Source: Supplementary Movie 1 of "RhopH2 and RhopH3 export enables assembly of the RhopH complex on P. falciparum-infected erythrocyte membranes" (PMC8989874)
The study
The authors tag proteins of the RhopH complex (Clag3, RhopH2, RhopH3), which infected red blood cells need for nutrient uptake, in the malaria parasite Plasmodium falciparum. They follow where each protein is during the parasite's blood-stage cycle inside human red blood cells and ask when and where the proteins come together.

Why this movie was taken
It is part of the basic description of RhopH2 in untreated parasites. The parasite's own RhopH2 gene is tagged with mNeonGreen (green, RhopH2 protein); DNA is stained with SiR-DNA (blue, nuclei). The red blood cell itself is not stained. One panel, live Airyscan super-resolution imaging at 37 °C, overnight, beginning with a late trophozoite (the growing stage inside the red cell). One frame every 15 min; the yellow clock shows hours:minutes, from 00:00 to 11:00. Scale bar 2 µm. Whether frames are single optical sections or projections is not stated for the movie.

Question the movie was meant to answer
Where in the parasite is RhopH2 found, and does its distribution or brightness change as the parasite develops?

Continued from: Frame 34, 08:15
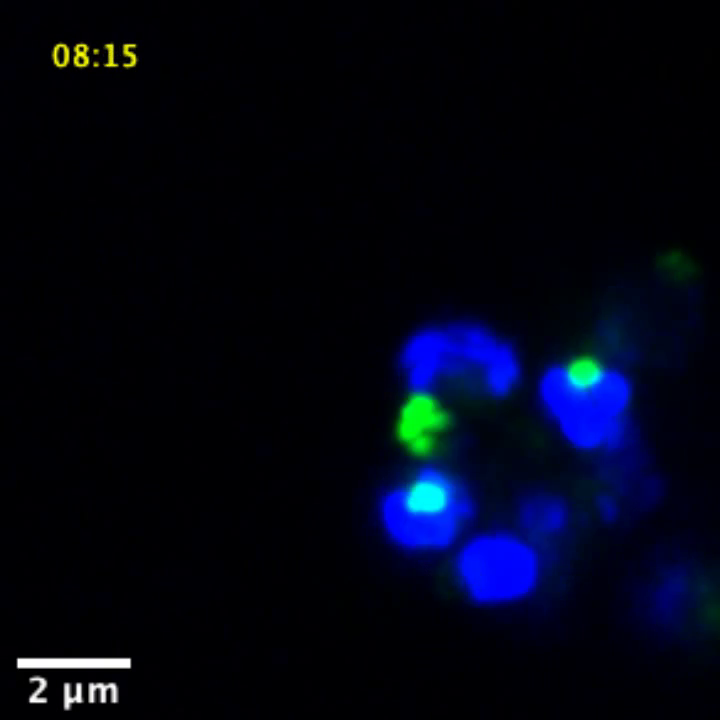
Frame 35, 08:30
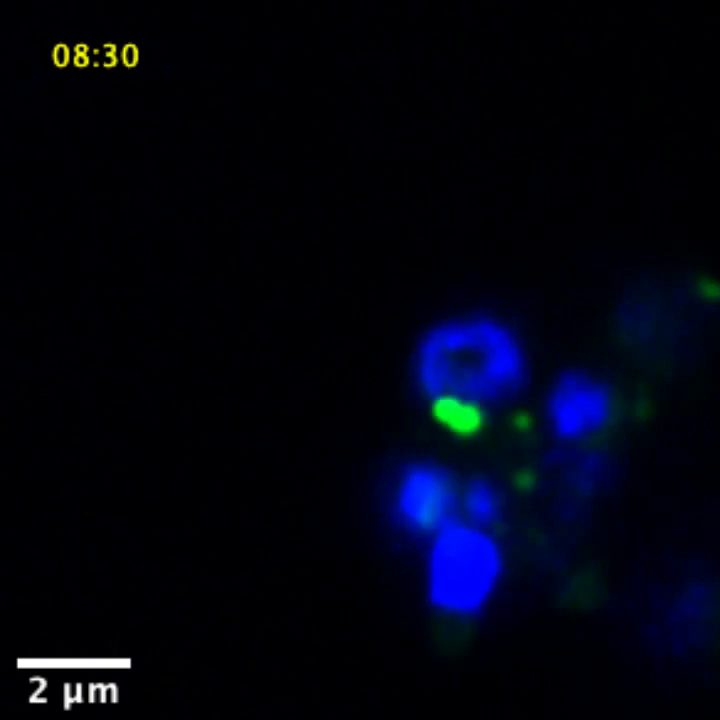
The merozoites or parasite remnants are still turning within their cluster, and different RhopH2 stores have come into view. The two DNA bodies that carried bright stores at 08:15 now show none, or only a faint streak. Their DNA also looks smaller or dimmer, so they have more likely tilted or left focus than discharged their rhoptries.

The many-lobed RhopH2 cluster has given way to two smooth, touching stores, together about 0.9 µm long, just outside the hollow DNA body. This resembles one merozoite's rhoptry pair, so the extra lobes may have come from overlapping organelles or movement during scanning, although the stores cannot be matched. The DNA arc has closed into a ring nearly 2 µm wide again, strengthening the case for a lasting hollow structure, probably degenerating.

Two dim RhopH2 puncta, about 0.3 µm across, now lie in the open centre away from bright DNA. They could be out-of-focus rhoptries or fragments from broken cells. No invasion is visible.

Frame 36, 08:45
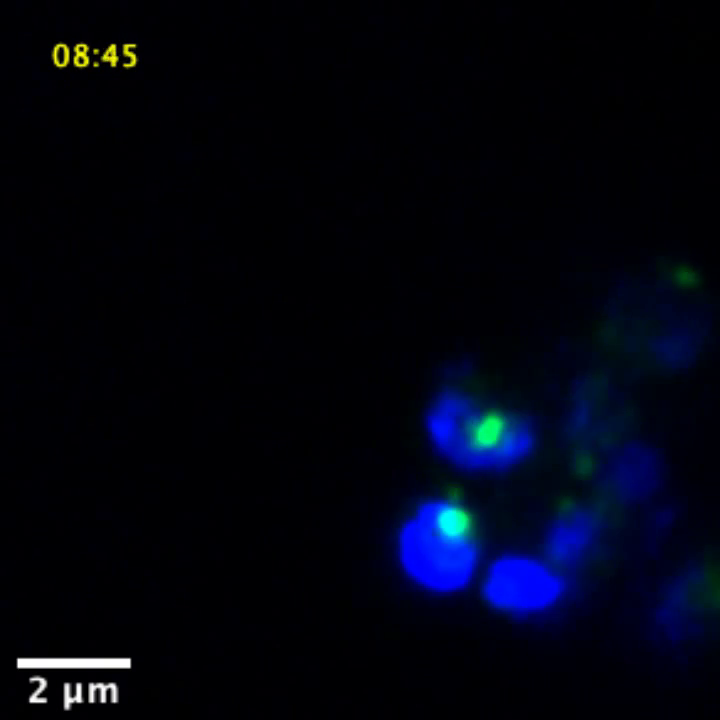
The merozoites or parasite remnants are still turning together three hours after the parasite opened, and RhopH2 remains in compact stores. The DNA ring has opened into a crescent of similar width, about 1.9 µm, with one RhopH2 store of about 0.6 µm in its hollow instead of the touching pair outside. A cup-shaped DNA mass would look like a ring end-on and an arc from the side, so I would now call it a cup rather than a closed hollow body. It could be a deformed nucleus or several nuclei pressed around rhoptries; it is still wider than a healthy merozoite nucleus should be.

A neighbouring DNA body about 1.5 µm across now carries a bright store on its centre-facing side, where only a faint streak showed at 08:30. If it is the same body, this fits its rhoptries turning back into focus. Another solid body has no store. Two dim puncta now lie near fainter DNA, making out-of-focus rhoptries somewhat likelier than loose fragments. No invasion is visible.

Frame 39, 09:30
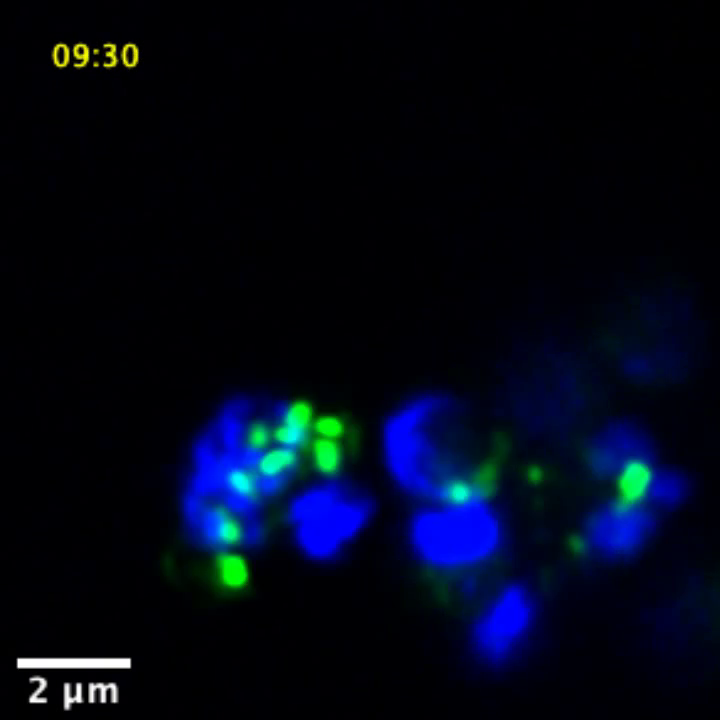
A second group of RhopH2-loaded material has come into view beside the original cluster, most likely by drifting in or coming into focus. The space there was empty at 09:15; by 09:30 it holds a mass about 3.4 µm across with roughly nine compact stores, over mottled DNA and beside one solid DNA body. New synthesis could not build this in 15 minutes. So many stores suggest another schizont or its merozoites, although a hidden part of the first parasite is possible. Its SiR-DNA is as bright as that of the opened parasite, but this does not prove that it has opened too: in a RhopH3-tagged parasite filmed for the same study, SiR-DNA brightened gradually while the schizont was still compact.

The original group keeps turning. Its DNA ring returned at 09:00 and 09:15, with lobed RhopH2 just outside, then opened into an arc at 09:30, supporting a rotating cup. A neighbouring body looked notched as well, so deformation, or DNA pressed around unstained material, may be general in these remnants. RhopH2 stays packed, and no invasion is visible.

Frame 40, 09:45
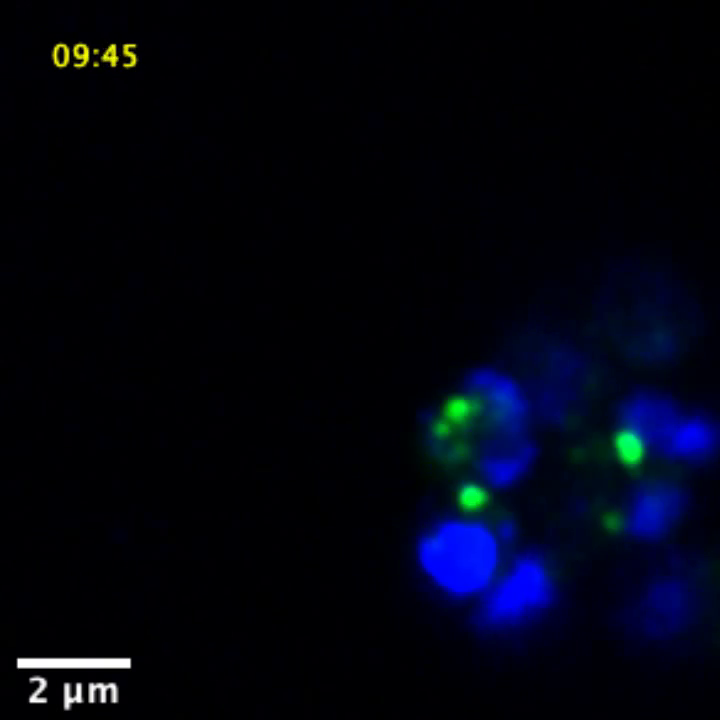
The second group of RhopH2-loaded material has gone after being visible in a single frame. Its DNA and all nine or so stores disappeared together within 15 minutes, which fits a separate schizont or group of merozoites drifting past or leaving focus. Rhoptry discharge would not remove the DNA as well. Such a brief visit also makes a hidden part of the first parasite less likely.

The original merozoites or remnants remain together four hours after opening. The DNA arc, about 2 µm long, now opens away from the cluster instead of toward its centre, supporting a turning cup. A few RhopH2 puncta, about 0.3 to 0.4 µm across, and faint haze lie in its hollow. They could be out-of-focus rhoptries or fragments of broken ones. A round 0.5 µm store between the cup and the solid DNA body, and another across the centre, show that much RhopH2 is still packed. No invasion is visible.

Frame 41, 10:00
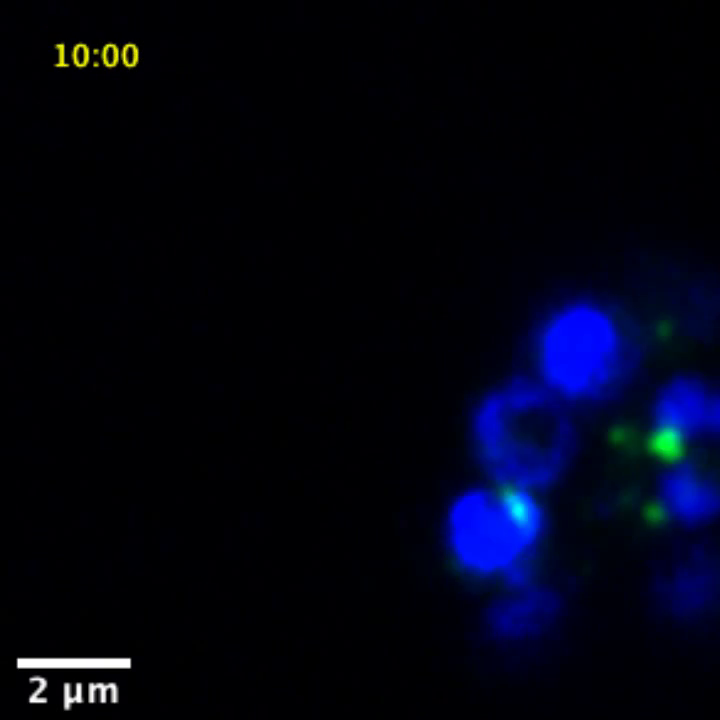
The merozoites or remnants are still tied together: over these 15 minutes, much of the group shifted about 0.7 µm while largely keeping its arrangement. For once some stores can be matched. The bright RhopH2 store and two dimmer puncta across the centre moved with their neighbouring DNA, so these dim puncta are probably held in place rather than drifting as loose fragments.

Elsewhere the group turned or changed depth. The DNA arc is again a ring, about 1.8 µm wide, and the RhopH2 puncta in its hollow are gone, which suits a tilting cup better than rhoptry discharge. A solid DNA body has come into focus beside it, where faint signal lay at 09:45. The other solid body now has an elongated store overlapping its edge, probably the round one seen beside it before.

At 1.4 to 1.8 µm, these bodies match whole merozoites better than their nuclei, so SiR-DNA may be spreading beyond the nucleus in dying cells, though this is a guess. No invasion is visible.

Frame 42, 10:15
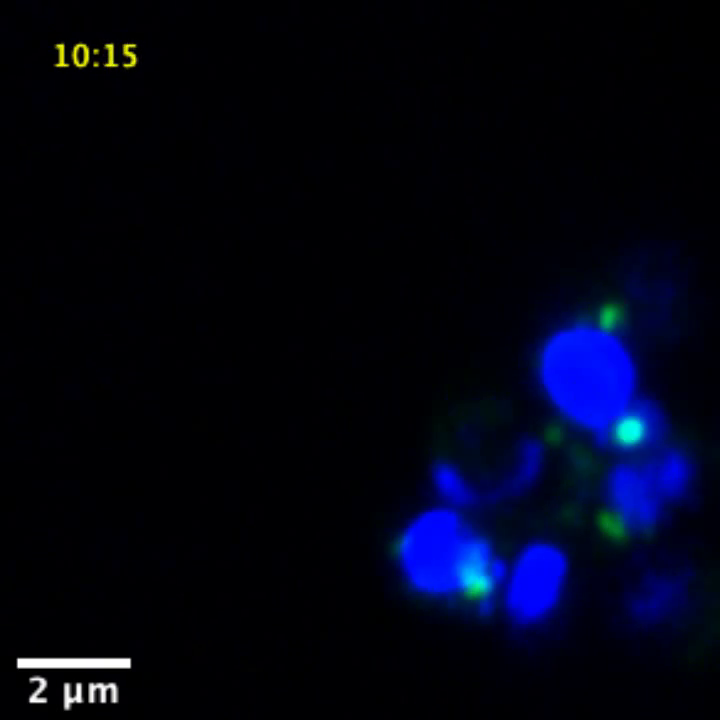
The merozoites or remnants are still loosely held together four and a half hours after opening, now drifting as a group while individual bodies turn or shift against each other. The RhopH2 stores across the centre, three dim puncta and most DNA bodies moved 0.7 to 1.1 µm in roughly the same direction, so the puncta again behave as tethered material. The upper solid DNA body did not follow, and a bright 0.5 µm store now sits beside it. The other solid body carries RhopH2 away from the cup rather than toward it, probably through turning.

The DNA ring has opened into an arc of similar width, as expected of a tilting cup. A dim body has become a solid one, 0.9 by 1.4 µm, probably by coming into focus.

That size suits a whole merozoite, but the upper body, now 1.6 by 1.9 µm, is too large, so my whole-merozoite match at 10:00 was too general; clumping or swelling is likelier there. No invasion is visible.

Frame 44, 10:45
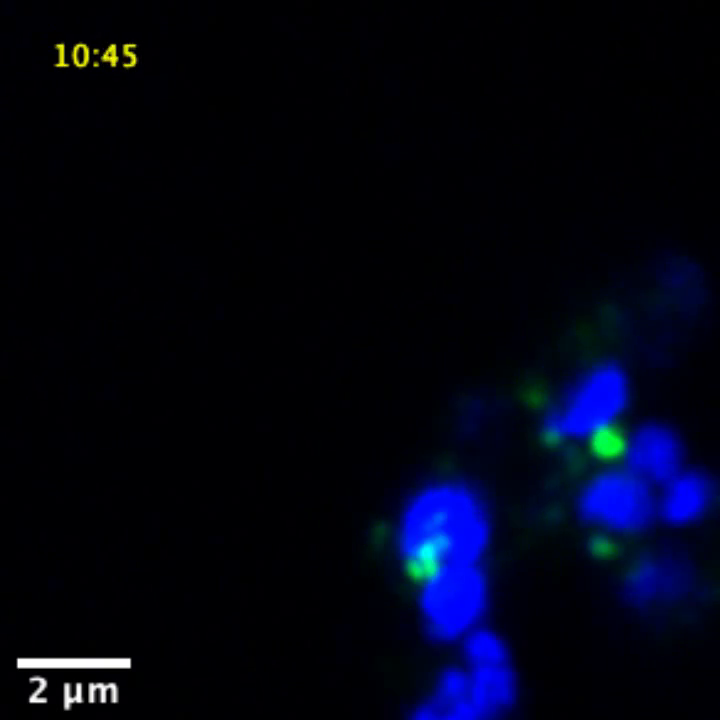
The merozoites or remnants are still tethered and turning five hours after the parasite opened, and RhopH2 remains packed. A bright 0.5 µm store kept its place between the upper DNA body and its neighbours throughout, so this one at least shows no sign of discharge.

The large upper DNA body became a crescent about 1.3 µm across, with RhopH2 at its opening, then a wedge. If it is the same body, the clumping or swelling I favoured at 10:15 is incomplete: it may be another hollow structure that looked solid from one side. The original cup has faded to a trace, probably out of focus. The two lower bodies now touch, and a lobed RhopH2 cluster overlaps the edge of one, having probably turned with it.

Several small DNA bodies, about 0.7 µm across, have entered at the field edge, probably by drifting or coming into focus. Their size suits merozoite nuclei, but their lack of visible RhopH2 could reflect focus, loss or discharge. No invasion is visible.

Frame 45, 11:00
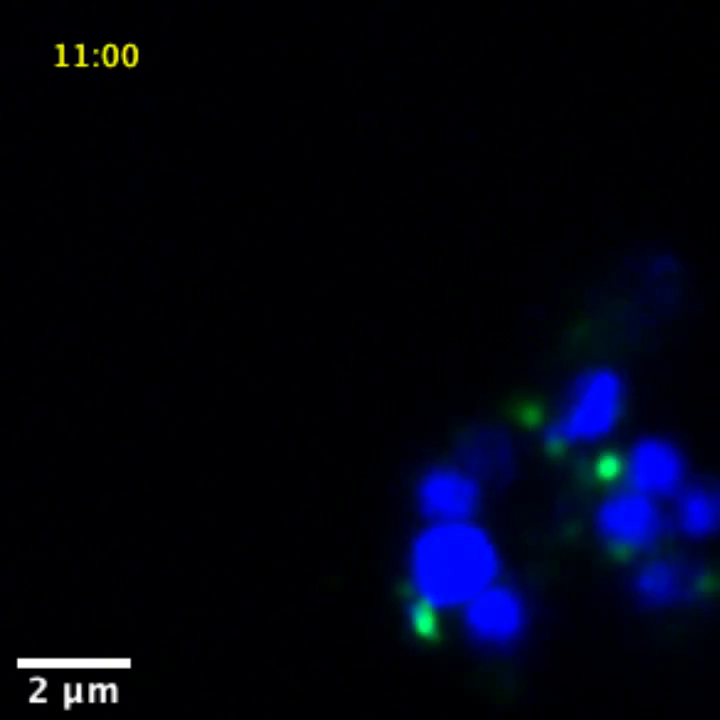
The merozoites or remnants end the movie still tethered and turning, with RhopH2 still packed five and a quarter hours after the parasite opened. The bright store moved about 0.4 µm away from the wedge-shaped DNA body, which barely shifted, and roughly along with the three DNA bodies on its other side, so it probably belongs with them. It looks smaller, about 0.45 µm, but focus or bleaching could explain that as well as partial discharge. The dim puncta largely kept their places.

The two lower DNA bodies have become three, including a smooth one 1.5 µm across, with an elongated RhopH2 store now beside it rather than overlapping DNA. Turning could explain this; division is very unlikely here. The small DNA bodies at the field edge have gone, so they were probably passing by or briefly in focus.

Overall, RhopH2 built up in compact, probably rhoptry, stores before opening. Only about a fifth of the RhopH2 signal seen at 05:30 is still in view, so much was lost from sight by dispersal, focus, bleaching or partial discharge, which cannot be told apart. Without invasion, its transfer to a host membrane remains untested here.

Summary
In blood-stage *P. falciparum*, other work shows that RhopH proteins are made late in the cycle and packed into rhoptries for delivery at invasion (PMC7840181). At 00:00 this parasite held a faint, diffuse RhopH2 pool, probably in the ER, and about half a dozen puncta. The stores brightened and enlarged by 01:45 while the pool stayed about level. The pool grew from about 02:00, peaked around 03:30 to 03:45 and then faded, so export probably came to exceed synthesis. By 04:45 most RhopH2 lay in eight to ten separate, mainly peripheral stores, several with DNA just inside, as expected of rhoptries assigned to future merozoites.

Between 05:30 and 05:45 the parasite opened and SiR-DNA brightened at least sixfold, probably through better dye access. Egress or premature rupture could explain this, as no separate merozoites had been visible beforehand. The merozoites or remnants never fully dispersed. They turned and drifted together until 11:00, with deformed or swollen DNA bodies and some RhopH2 still in compact stores. No invasion was visible.

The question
RhopH2 lies in a diffuse, probably ER, pool and in compact, probably rhoptry, stores, and both its distribution and its brightness change as the parasite develops. The movie answers this partly. Visible RhopH2 rose about threefold between 00:15 and 03:15; the still larger rise in the first 15 minutes probably owes much to focus, since DNA signal doubled with it. The redistribution is clear: small puncta amid diffuse signal at first, larger stores at 01:45, a larger pool around 03:30, and mostly discrete stores at 04:45. Stores beside DNA bodies are plain at 05:45. Focus, bleaching and saturation prevent measuring total RhopH2. Without ER or rhoptry markers, the compartments are inferred. A weak host-membrane pool would not show at this display level. Without invasion, transfer to a host membrane is not shown, and the probably dying state after 05:45 limits later conclusions.

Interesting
The diffuse RhopH2 pool rose while the stores were filling, then emptied between about 03:45 and 04:45 while the stores kept most of their signal. Synthesis may stop before packing does. I am fairly sure of the emptying but not of its cause. Full z-stacks with an ER marker, and blocking export with brefeldin A, would test this.

RhopH2 stayed packed in some stores for over five hours after opening, so opening did not cause complete rhoptry discharge. Visible signal still fell to about a fifth, through dispersal, focus, bleaching or partial discharge. In the study's RhopH3 movie, DNA bodies likewise stayed clumped for over two hours after the parasite opened, with compact stores beside them. The stall is therefore not peculiar to the RhopH2-tagged line and may come from the imaging or dye. Membrane and rhoptry-neck markers, fresh red cells and a lower light dose would separate stalled egress from light damage and show whether discharge needs host contact.

DNA bodies repeatedly appeared as rings or arcs nearly 2 µm wide, sometimes with RhopH2 in the hollow. They could be degenerating nuclei, DNA pressed around residual material, or dye spreading through dying cells. I am fairly sure of a cup shape but not its cause. A histone tag, viability dye and correlative electron microscopy would help.

